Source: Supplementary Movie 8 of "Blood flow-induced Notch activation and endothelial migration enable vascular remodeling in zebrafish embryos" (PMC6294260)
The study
The authors image living zebrafish embryos to ask how blood flow relates to the remodeling of trunk vessels into arteries and veins, and to the behaviour of the endothelial cells lining them. They also use cultured human endothelial cells under controlled flow.

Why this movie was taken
It is part of the description of blood flow in the large trunk vessels; a companion movie covers the smaller intersegmental vessels. The embryo is Tg(gata1:dsRed), in which all erythrocytes express dsRed; no treatment is indicated in the movie's legend or labels. The single panel is shown in grayscale, with labelled cells dark on a pale background. Printed labels give the age, 30 hpf (hours post fertilization), and mark the dorsal aorta (upper, red text) and the posterior cardinal vein (just below, blue text). A clock at upper left runs from 0.0 to 7435.1 ms over 500 frames, about 15 ms apart. There is no scale bar.

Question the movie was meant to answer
How do erythrocytes move over time in the dorsal aorta and in the posterior cardinal vein, and how do the two vessels compare?

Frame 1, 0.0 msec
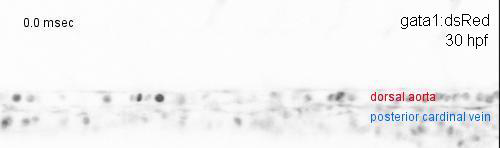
The trunk's main circuit is two parallel vessels: the dorsal aorta, which carries blood from the heart toward the tail, and the posterior cardinal vein just ventral to it, which returns blood toward the heart. DsRed marks erythrocytes, so the cells act as flow tracers, while plasma and endothelium are unlabelled. At 30 hpf these are primitive erythrocytes, nucleated and still fairly round, and circulation is only hours old. Heart rates of 94 per minute at 24 hpf and 142 at 48 hpf have been reported (PMC8589177), so about two beats per second is expected here, with frames close enough to resolve each one. The test is how strongly each pulse drives cells in the aorta, and how much of it survives passage through the tail's vessels into the vein.

Now, both vessels already contain erythrocytes. Aortic cells lie roughly in a row, singly or in small clusters with plasma gaps, as expected in a narrow tube with few circulating cells. Venous cells are more scattered across the vessel's depth, some blurred because they lie out of focus. Round rather than streaked outlines show only that the exposure is short; one frame cannot give speed, direction or phase of the beat. No labelled cells are evident in the tissue dorsal to the aorta, so the intersegmental vessels there probably carry few erythrocytes yet, or lie outside the focal plane.

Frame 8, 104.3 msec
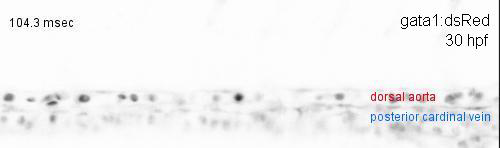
The heart is now driving blood tailward through the aorta while the vein returns it headward at lower speed. The fastest aortic erythrocytes advance about two cell diameters every 15 ms, easing slightly by the end, so the opening belongs to the fast phase of a beat. Venous cells move the opposite way at about a quarter to a third of that. That fits pressure lost through the tail's vessels, and perhaps a larger venous cross-section.

The vein is not quite steady: its cells quicken from about 0.4 to 0.6 diameter per 15 ms while the aorta is passing its peak. This could be the arterial pulse arriving late and weakened, which a full beat should test.

Aortic cells do not all share one speed: the darkest one covers only about two-thirds the distance of the fastest. It probably travels closer to a wall, where viscous drag slows the blood. Newly arriving cells along the aortic floor look thin and tilted, so they may be discoid cells seen edge-on or turned by shear.

Fast aortic cells still look round, so short exposure rather than slow blood explains their outlines. This interval is probably only a fifth of a beat.

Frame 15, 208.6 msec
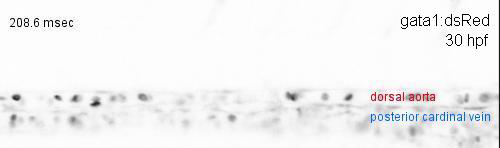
The aorta appears to be passing from systole toward diastole: its erythrocytes keep moving tailward but slow steadily, while venous flow nearly holds its pace. Well-focused upstream aortic cells fall to about half or less of their starting speed over these 100 ms, from roughly 1.5 to 0.6–0.7 cell diameter per 15 ms, so the driving pressure is probably decaying between ejections. No aortic cell stops or reverses, perhaps because recoil of the heart outlet and vessel walls, plus inflow still under way, sustains forward flow.

Venous cells continue headward at about 0.55–0.65 diameter, so by the end the upstream aorta and the vein are almost matched. The ratio of a quarter to a third therefore described only the fast phase. The vein is running at the faster pace it reached while the aorta was passing its peak, so a delayed, damped pulse remains possible until a full beat is seen. Resistance and compliance in the tail's vessels would produce such smoothing.

A trailing cell nearer the aortic midline catches up with the thin cell on the floor, supporting wall drag as the cause of unequal speeds.

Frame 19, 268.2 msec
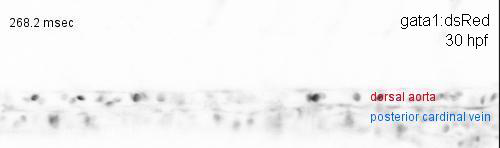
The aorta is still running down between beats, with no new ejection visible. Its erythrocytes slow on average from about 0.65 to just over 0.5 cell diameter every 15 ms. A round cell near the midline and the darkest cell downstream both advance by about 0.6–0.8 diameter, well under half the fast-phase pace. Stored pressure, or residual inflow from the heart, is probably still pushing blood tailward.

Venous erythrocytes continue headward at about half a diameter per 15 ms, some at 0.7–0.8. The fastest aortic cells now barely exceed the fastest venous ones, and slower aortic cells are already outpaced. Within these few frames the vein shows neither a surge nor a clear fall.

Aortic cells keep shearing past one another. A paler cell emerges ahead of a dark cluster, and the cell on the aortic floor moves at only about 0.3 diameter, roughly half the pace of its midline neighbours, while turning from compact to thin and tilted. This probably reflects tumbling in the steep velocity gradient near the wall.

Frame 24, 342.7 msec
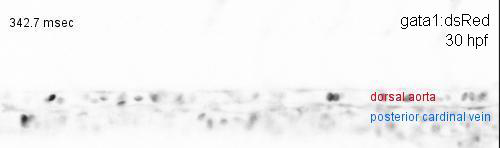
The aorta is now deep in its run-down between beats, and the vein has caught up with it. Erythrocytes still move tailward without stopping or reversing, but their average falls from about 0.5 to 0.35 cell diameter per 15 ms, and one dark cell covers far less ground than at the start of the interval. No new ejection has arrived, so stored pressure is probably still draining.

Venous erythrocytes keep moving headward at about 0.5–0.6 diameter per 15 ms, several near 0.7, and ease slightly at the end. They match or outpace most aortic cells, so the aortic lead has gone. The crossover comes from aortic slowing rather than from a fresh venous speed-up.

Speed also varies across each vessel. The thin cell on the aortic floor lags its midline neighbours, and a venous cell nearer the dorsal wall is caught up by two deeper ones, consistent with wall drag in the vein too.

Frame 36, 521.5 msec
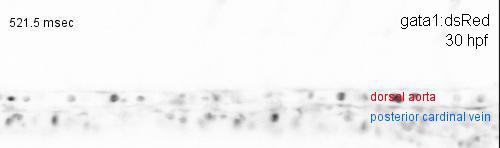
The heart has just sent a new pulse down the aorta, ending diastole. Until about 430 ms aortic erythrocytes only crept tailward, a well-focused one covering about a quarter of a cell diameter every 15 ms, so venous cells outran it about twofold. They then accelerate: by 520 ms aortic cells cover about 1.5–1.9 diameters per 15 ms, six- to sevenfold faster and close to the opening pace. A dark pair far downstream speeds up almost together with the upstream cells, as expected if pressure travels through the aorta much faster than blood itself. An opening fast phase already under way at time zero fits roughly two beats per second.

Venous erythrocytes do the opposite. They slow from about 0.5 to just over 0.3 diameter per 15 ms and reach their slowest as the aorta surges; one dark venous cell, followed through, falls from about 0.5 to 0.2–0.3. Together with the quickening during the first 100 ms, this shows that the vein pulses too, weakly and out of step with the aorta. The simplest explanation is that each arterial pulse reaches the vein late and damped after crossing the tail's vessels, though heart filling could also modulate venous return.

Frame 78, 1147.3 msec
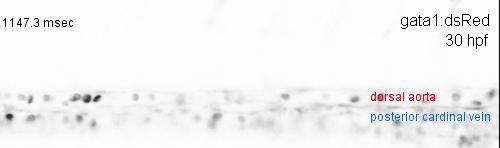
The heart completes a full cycle and begins another, and the aorta repeats the earlier pattern. After the surge near 520 ms, aortic erythrocytes slow in steps, from about one cell diameter per 15 ms after 630 ms to roughly half, then to a quarter or less by 900–950 ms, still without stopping or reversing. Pressure therefore probably drains through the tail until the next ejection. From about 970 ms they accelerate again, to 1.7–1.8 diameters by 1050 ms, and a very dark cluster enters. The surges lie about 520 ms apart, close to two beats per second.

Venous erythrocytes also cycle once. They quicken to about 0.6 diameter per 15 ms near 650 ms, settle near 0.5, outrunning aortic cells about twofold in their trough, drop to about 0.36 as the aorta surges near 1000 ms, then rise toward 0.6 by 1147 ms. The same sequence thus recurs one beat later, which supports a delayed, damped pulse and weakens the idea of a chance streamline.

Ventral to the tailward end of the vein, a small group of erythrocytes appears by about 625 ms and barely moves for roughly half a second, so blood pauses locally even while the main vein flows.

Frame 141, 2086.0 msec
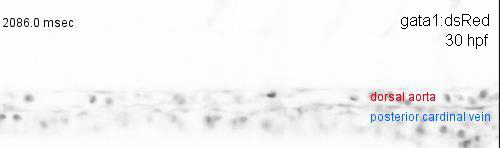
The heart delivers two more ejections, with aortic upstrokes near 1520 and 2040 ms. A train of aortic erythrocytes keeps its spacing from 1311 to 1460 ms, creeping tailward by about 0.4 cell diameter per 15 ms on average and slowing to about 0.2 before the first upstroke. Cells then surge at about 1.8 diameters near 1600–1650 ms, so a different set occupies the vessel by 1773 ms. From 1773 to 1937 ms a trio in the new set moves at only about half a diameter per 15 ms, falling to 0.3 before the second upstroke, which is in full swing by 2086 ms.

The vein follows with its own weaker cycle. Its cells run at about 0.6 diameter near 1250 ms, slow to 0.4 as the aorta surges, return to about 0.6 near 1700 ms and slow again before 2000 ms. The vein's twofold lead belongs only to the deepest aortic trough.

Ventral to the tailward end of the vein, the paused erythrocytes begin to leave. From about 1180 ms a very dark cell rises out of the group, followed by a paler one, and both speed up as they join the vein; others creep or arrive behind them, and more leave after about 1620 ms. The recess probably holds blood for a few hundred milliseconds rather than trapping it.

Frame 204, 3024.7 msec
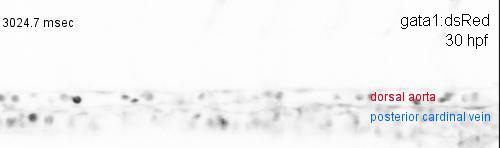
The heart finishes one ejection and delivers another, and each is followed by the same aortic run-down. The surge that began near 2040 ms peaks at about two cell diameters per 15 ms by 2140 ms, then fades to about 0.2 by 2490 ms. The next upstroke, near 2545 ms, again reaches nearly two diameters by 2650 ms and falls to about 0.3 by 2985 ms. A train near the upstream end keeps its order and advances tailward from 2861 to 3025 ms, so diastolic flow has still not stopped.

Venous erythrocytes return headward at about 0.6 diameter per 15 ms near 2160–2310 ms, only 0.37 as the aorta surges near 2500–2600 ms, and 0.6 again near 2800 ms. The vein therefore carries the heart's rhythm, with less than twofold swings and its crest 100 ms or more after the aortic one, which favours damping and delay in the tail's vessels.

Erythrocytes leave the ventral recess one after another and run along the vein, and the recess is sparse by 3025 ms. It therefore empties and refills through passing cells; focus may contribute to its faintness.

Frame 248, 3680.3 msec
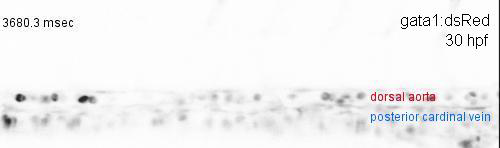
The heart delivers two more ejections about 515 ms apart, with aortic upstrokes near 3045 and 3560 ms. Each carries erythrocytes at 1.8–2 cell diameters per 15 ms and replaces the visible set; the second is still near its peak as the interval ends.

Between these pulses the aorta runs down again. Its train advances tailward at about 0.6–0.7 diameter per 15 ms near 3300 ms, then only about a quarter by 3500 ms, keeping its order. A very dark, lens-shaped erythrocyte holds much the same tilt over about seven diameters of travel, so not every cell appears to tumble; its position across the stream may matter.

Venous erythrocytes slow to about 0.4 diameter per 15 ms while the aorta surges near 3100 ms, quicken to nearly 0.7 by about 3280 ms, then settle toward 0.45–0.5 and slow again to about 0.4 during the second ejection. The venous crest thus comes roughly 200 ms after the aortic upstroke, fitting a delayed and damped pulse.

A new group of erythrocytes gathers in the ventral recess from about 3260 ms and is dense by 3680 ms, supporting renewal by arriving cells, though focus could contribute.

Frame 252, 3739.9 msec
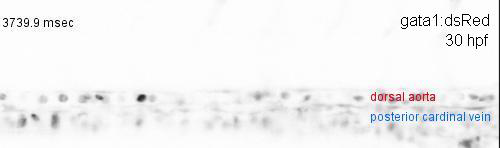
The aorta is in the fast phase of a beat, just past its peak. A dark erythrocyte pair advances tailward by about 1.5 cell diameters every 15 ms, and cells farther downstream ease from about 1.7 to 1.5. Driving pressure is probably only beginning to decay. A round cell behind the pair slows and pales abruptly at the end, perhaps turning or leaving focus, so darkness alone is an unreliable identity marker.

Venous erythrocytes return headward at less than half the fastest aortic speed, but they are accelerating. Their average rises from about 0.5 to 0.65 diameter per 15 ms over these four steps, while the aorta slows. This is the rising limb of the weaker venous pulse, probably the arterial pulse arriving late through the tail's vessels. Single blurred cells show it poorly; it is clear when the whole vein is taken together.

A thin, tilted cell on the vein's dorsal side gains on a deeper one, so apparent height alone does not predict venous speed; position toward or away from the viewer probably matters too.

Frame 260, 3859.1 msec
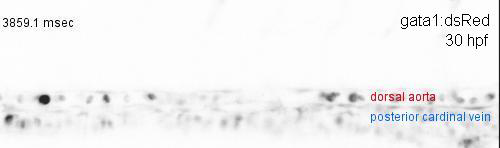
The aorta is in its run-down after the latest ejection, and by the end its lead over the vein is gone. The very dark, rounded erythrocyte that enters upstream slows from roughly 0.9 to 0.6 of an ordinary cell diameter per 15 ms or less, and upstream cells as a group fall from about 1.1 to 0.5. Cells farther downstream also slow by about half but stay faster throughout, moving from about 1.2 to 0.65. All still advance tailward, so driving pressure is probably decaying without flow stopping.

Venous erythrocytes return headward at about 0.6–0.7 diameter per 15 ms, matching or outrunning the upstream aortic cells by 3859 ms. This is the crest of the venous pulse: it arrives roughly 200 ms after the aortic upstroke, while the aorta is already slowing, and begins to ease at the end.

A tall venous profile resolves into two overlapping cells; the dorsal one pulls ahead, so streamlines differ within the vein. The dark cell's apparent size may partly reflect intense dsRed signal, so it need not be a larger erythrocyte.

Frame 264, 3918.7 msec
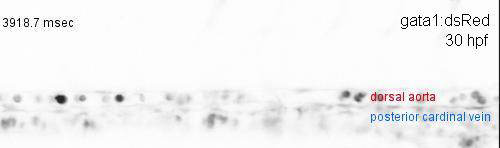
The aorta continues its run-down about 200–250 ms after the last ejection, so driving pressure is probably still draining through the tail. The very dark erythrocyte slows from about 0.6 to 0.4 of an ordinary cell diameter per 15 ms, while the pale cell behind it holds near 0.5. The pair far downstream still makes roughly 0.65–0.75, so slowing is again uneven along the vessel; position across the stream could explain this. None stops or reverses.

Venous erythrocytes keep returning headward without slowing in step. Two neighbours show how streamlines differ: one moves about 0.5–0.6 diameter per 15 ms, while the slightly more dorsal cell behind it covers about 0.8 and halves the gap between them. That faster cell ends nearly twice as fast as the dark aortic one, but its slower neighbour only modestly exceeds it.

The dark cell carries a small point on its upstream side throughout, perhaps shear deformation or an overlapping cell, so it may not be a single simple erythrocyte.

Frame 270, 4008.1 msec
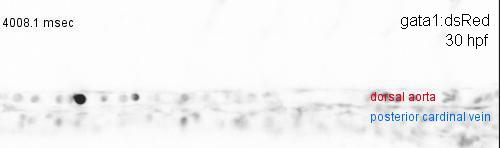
The aorta is sinking into its pre-beat trough, roughly 350 ms after the last ejection, so driving pressure has nearly drained away. The very dark erythrocyte slows from about 0.5 to 0.3 of an ordinary cell diameter per 15 ms. The pale cell just downstream falls from about 0.55 to 0.3, mostly late in the interval, and the far-downstream pair also loses speed before becoming hard to follow. All still advance tailward. The pace approaches the quarter-diameter creep that preceded the tracked surge, so another ejection is probably due within about 100–150 ms.

Venous erythrocytes return headward at an average of about 0.5 diameter per 15 ms, easing from about 0.55 to 0.47. The vein is thus past its crest and slowing too, but more gently, so it again outruns the aorta about twofold, as in the earlier deep troughs.

A pale cell separates behind the dark one, yet the upstream point remains; overlap with that neighbour therefore cannot fully explain the point, leaving deformation or an attached cell. The round cell farther downstream pales, shows a lighter centre, then partly darkens, probably by turning or shifting focus.

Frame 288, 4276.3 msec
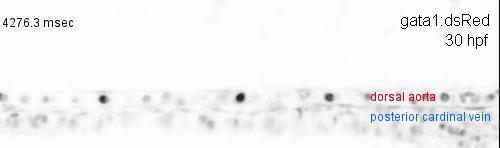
The heart delivers its next ejection, within the window predicted from the trough. The very dark aortic erythrocyte still creeps at about 0.3 of an ordinary cell diameter per 15 ms until 4053 ms. It then averages about 0.85 by 4098 ms and 1.6 from 4098 to 4187 ms, before easing to 1.3 and 1.1. One distinctive cell thus shows upstroke, peak and early decline, a five- to sixfold rise. It comes roughly half a second after the previous ejection, so it supports two beats per second.

Venous erythrocytes continue headward and show the delayed response within this interval. They dip to about 0.37 diameter per 15 ms during the aortic upstroke, then climb past 0.5 after about 4170 ms and reach 0.65 by 4276 ms, when the aorta is already slowing. That is close to a doubling, against the aorta's five- to sevenfold rise, again consistent with damping and delay in the tail's vessels.

As the dark cell accelerates it leaves the pale cell behind, loses its upstream point by 4142 ms and looks smaller. The point may have been an overlapping neighbour after all; rotation or a focus shift could also contribute.

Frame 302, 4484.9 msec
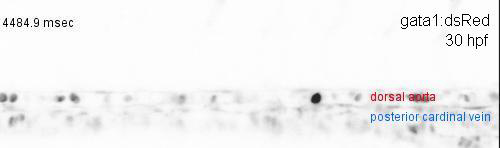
The aorta runs down again after the latest ejection, as driving pressure probably drains through the tail. The very dark erythrocyte advances about 0.85 of an ordinary cell diameter per 15 ms until 4351 ms, then slows to about 0.6 by 4410 ms and 0.3–0.4 thereafter, without reversing. Not all of that is pressure decay: two paler cells behind it still cover roughly 0.7–0.8 from 4381 to 4425 ms and gain on it, so it has probably moved into a slower streamline.

The dark cell also changes from a tilted oval to an upright spindle, then leans the other way, which suggests rotation in shear. At 4410 ms it has a dorsal point while its pale neighbour lies apart, so the last note's overlapping-cell explanation weakens in favour of its own shape.

The vein is at its crest as the interval opens, returning blood headward at about 0.65 diameter per 15 ms, then eases to about 0.55. By the end it outruns the dark cell and most of the aorta. A tentatively matched pair reaches 0.7–0.8, probably in a faster streamline.

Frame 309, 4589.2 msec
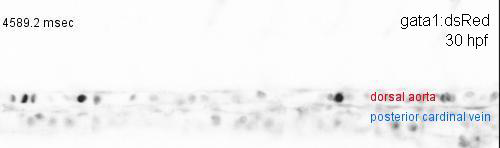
The heart is just starting another ejection, ending the aortic trough. Until about 4574 ms the very dark erythrocyte advances only about 0.3 of an ordinary cell diameter per 15 ms. Two pairs well upstream creep at almost the same pace, so weak driving pressure now limits most of these cells. In the final step the dark cell jumps to about 0.65–0.8 and the upstream pairs roughly double their pace together, fitting an arriving pressure pulse. This onset comes about half a second after the previous one, again supporting two beats per second, though its peak is not yet visible.

Streamlines still differ: a thin, pale cell ahead of the dark one pulls away at about 0.5, while another closes in behind until nearly touching. The dark cell's outline also shrinks, probably through rotation or defocus.

Venous erythrocytes return headward at about 0.5 diameter, easing to a little over 0.4 by the end. They outrun most aortic cells about twofold during the trough, but they are approaching their own slowest phase as the aorta begins to surge.

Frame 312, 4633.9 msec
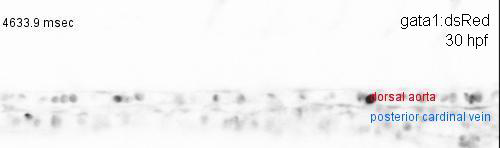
The heart's new ejection is now accelerating blood along the whole visible aorta, confirming the onset inferred in the last note. The very dark erythrocyte goes from about 0.85 to nearly 1.5 ordinary cell diameters per 15 ms. A trio well upstream rises from about 1 to nearly 2. Cells throughout the vessel quicken together, as expected if pressure spreads far faster than the blood itself. The upstream cells are still gaining speed, so the peak may not have been reached.

Venous erythrocytes return headward at only about 0.35–0.45 diameter per 15 ms, near the slowest part of their cycle, while the aorta reaches about four times their speed. The vein therefore does not answer the ejection at once; its speed-up in earlier beats came 100–200 ms later.

Faster flow also widens the differences between aortic streamlines: one initially thin cell lags at about 0.85–1, and the gap to its neighbour ahead roughly doubles. The very dark cell looks large again, so its earlier shrinkage was probably rotation or defocus.

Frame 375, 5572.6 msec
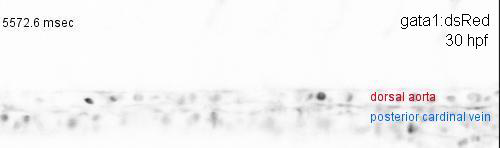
The heart completes the beat that was accelerating and delivers another, with an upstroke near 5110 ms, each followed by an aortic run-down. Aortic cells reach nearly two cell diameters per 15 ms by about 4710 ms. A newly entered, very dark erythrocyte then averages about 0.5 of an ordinary diameter from 4798 to 4947 ms and 0.3 to 5096 ms, with paler companions creeping tailward alongside. The second surge, at about 1.7–1.9 diameters, sweeps this train away by 5260 ms. The next run-down falls from about 0.5 near 5424 ms to a quarter to a third by 5573 ms, both upstream and far downstream. The two troughs lie about half a second apart, again fitting two beats per second.

Venous erythrocytes return headward with the same rhythm, weaker and later. They run at about 0.6 diameter per 15 ms near 4750 ms, slow to 0.38 as the aorta surges near 5110 ms, then reach nearly 0.7 by about 5340 ms before easing below 0.5. The vein outruns the aorta only in the trough, consistent with damping and delay in the tail's vessels.

One aortic erythrocyte near the floor probably darkens into a tilted lens as it creeps, suggesting rotation or a focus shift.

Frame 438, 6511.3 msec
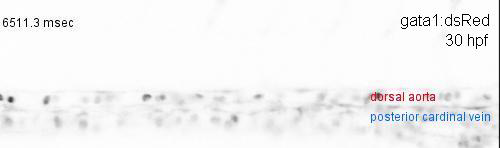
The heart delivers two more ejections, with aortic upstrokes near 5635 and 6155 ms, each followed by run-down. Cells surge at about 1.8–1.9 cell diameters per 15 ms just after each upstroke, so unfamiliar erythrocytes replace the upstream set, and the half-second spacing matches earlier onsets. Between them, several cells from upstream to mid-vessel advance together by about 0.5 diameter near 5900–6000 ms and only about 0.25–0.4 by 6100 ms. After the second, a tight dark cluster that has entered by 6347 ms probably continues tailward at about 0.6, though its cells are hard to match individually. No reversal is evident.

Venous erythrocytes slow to just under 0.4 diameter per 15 ms during each aortic surge, then quicken to nearly 0.7 around 5835 ms and 0.6 around 6355 ms. Both venous crests come about 200 ms after the aortic upstroke, so each ejection is probably transmitted through the tail in a damped and delayed form.

A short streak near the vein's dorsal border stays fixed while erythrocytes pass. It is probably wall-associated background fluorescence, although an adherent cell is possible.

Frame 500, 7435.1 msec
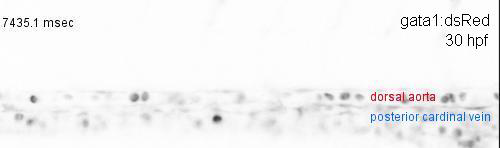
The heart delivers two more ejections, with aortic upstrokes near 6655 and 7175 ms, keeping aortic flow pulsatile but tailward to the end of the movie. Tracked aortic erythrocytes rise to about two cell diameters per 15 ms near 6700 ms and still cover 1.2–1.7 by 6800 ms. Run-down then shows clearly: a train of four and a downstream pair hold their spacing from 6973 to 7122 ms and advance together by about 0.4 diameter, slowing to 0.3. The second surge again reaches two diameters by 7290 ms, and upstream cells have slowed to about 0.5 by 7435 ms. The onsets lie about 520 ms apart, near two beats per second.

Venous erythrocytes slow to about 0.4 diameter per 15 ms during each aortic surge and return to 0.65 near 6850 and 7370 ms. Across the movie, then, aortic speed changes seven- to eightfold each beat, while venous speed changes less than twofold and crests later, probably because tail resistance and compliance damp and delay the pulse.

Near the ventral recess, one erythrocyte stays almost still within the tailward vein from about 6900 to 7240 ms before moving on, so local pauses also occur beside flowing blood. The streak at the vein's dorsal border remains fixed, favouring wall-associated signal.

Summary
The heart drives blood tailward through the dorsal aorta, and the posterior cardinal vein returns it headward. DsRed erythrocytes trace both flows. Fourteen aortic upstrokes occur, 500–527 ms apart (mean 516 ms, about 116 beats per minute), between the 94 and 142 per minute reported at 24 and 48 hpf (PMC8589177). Aortic cells reach nearly two cell diameters per 15 ms just after each ejection, then slow to about a quarter before the next beat, probably as driving pressure drains through the tail. Aortic flow never visibly stops or reverses. Cells far apart speed up within several milliseconds of each other, though blood needs hundreds to cover that distance, so pressure outruns blood. The vein pulses too: its cells slow to about 0.37 diameter per 15 ms as the aorta surges and quicken to about 0.65 roughly 200 ms after the upstroke, in every beat. The vein therefore trails the aorta at its peak and leads it in the trough. Damping and delay by tail resistance and vessel compliance probably explain this, though neither was measured.

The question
The movie answers clearly for direction, rhythm and relative speed. Aortic erythrocytes move tailward in strong pulses, changing speed seven- to eightfold within a beat. Venous erythrocytes move headward continuously, with a weaker pulse of just under twofold whose crest trails the aortic one by about 120 ms. On average aortic cells move about 1.8 times as fast as venous ones, perhaps because the vein offers a larger cross-section. The best evidence is 343–521 ms, when aortic creep becomes a surge while venous cells slow, and 4008–4276 ms, when one distinctive erythrocyte goes through trough, upstroke and early decline and the vein then quickens. Absolute speeds are unavailable without a scale bar, and one embryo cannot show variability.

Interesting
First, the venous pulse is small, late and locked to the heart. In other work at 48 hpf, blood pulses compressed in the aorta were expanded in the posterior cardinal vein (PMC8589177), which fits transmission through the tail. Here the tailward part of the vein may lead the headward part by about 10 ms, weakly favouring transmission over suction by the filling heart. The rhythm is well supported, its route is not. Imaging heart, tail vessels and vein together, or blocking the tail circuit, could separate these.

Second, aortic erythrocytes creep forward throughout diastole, and the pulse shrinks along the visible aorta, from about 1.8 peak and 0.25 trough upstream to 1.6 and 0.4 far downstream. Walls that store and release blood would do this, but residual heart inflow could sustain the creep, and sampling of different streamlines could mimic the shrinkage. Measuring aortic diameter with an endothelial reporter would test it.

Third, erythrocytes gather in a recess ventral to the tailward vein, pause for up to about half a second, then leave one after another and speed up as they join the vein. Movement at its mouth is greatest 100–200 ms after the aortic upstroke, so the venous pulse may help release them. Confidence is moderate, because focus could contribute. Volumetric imaging with photoconverted erythrocytes would measure residence time.

Fourth, some aortic erythrocytes tilt or change outline, while another held its tilt for about seven diameters. Position in the velocity gradient may decide which cells tumble. Confidence is low to moderate, since defocus also changes outline.

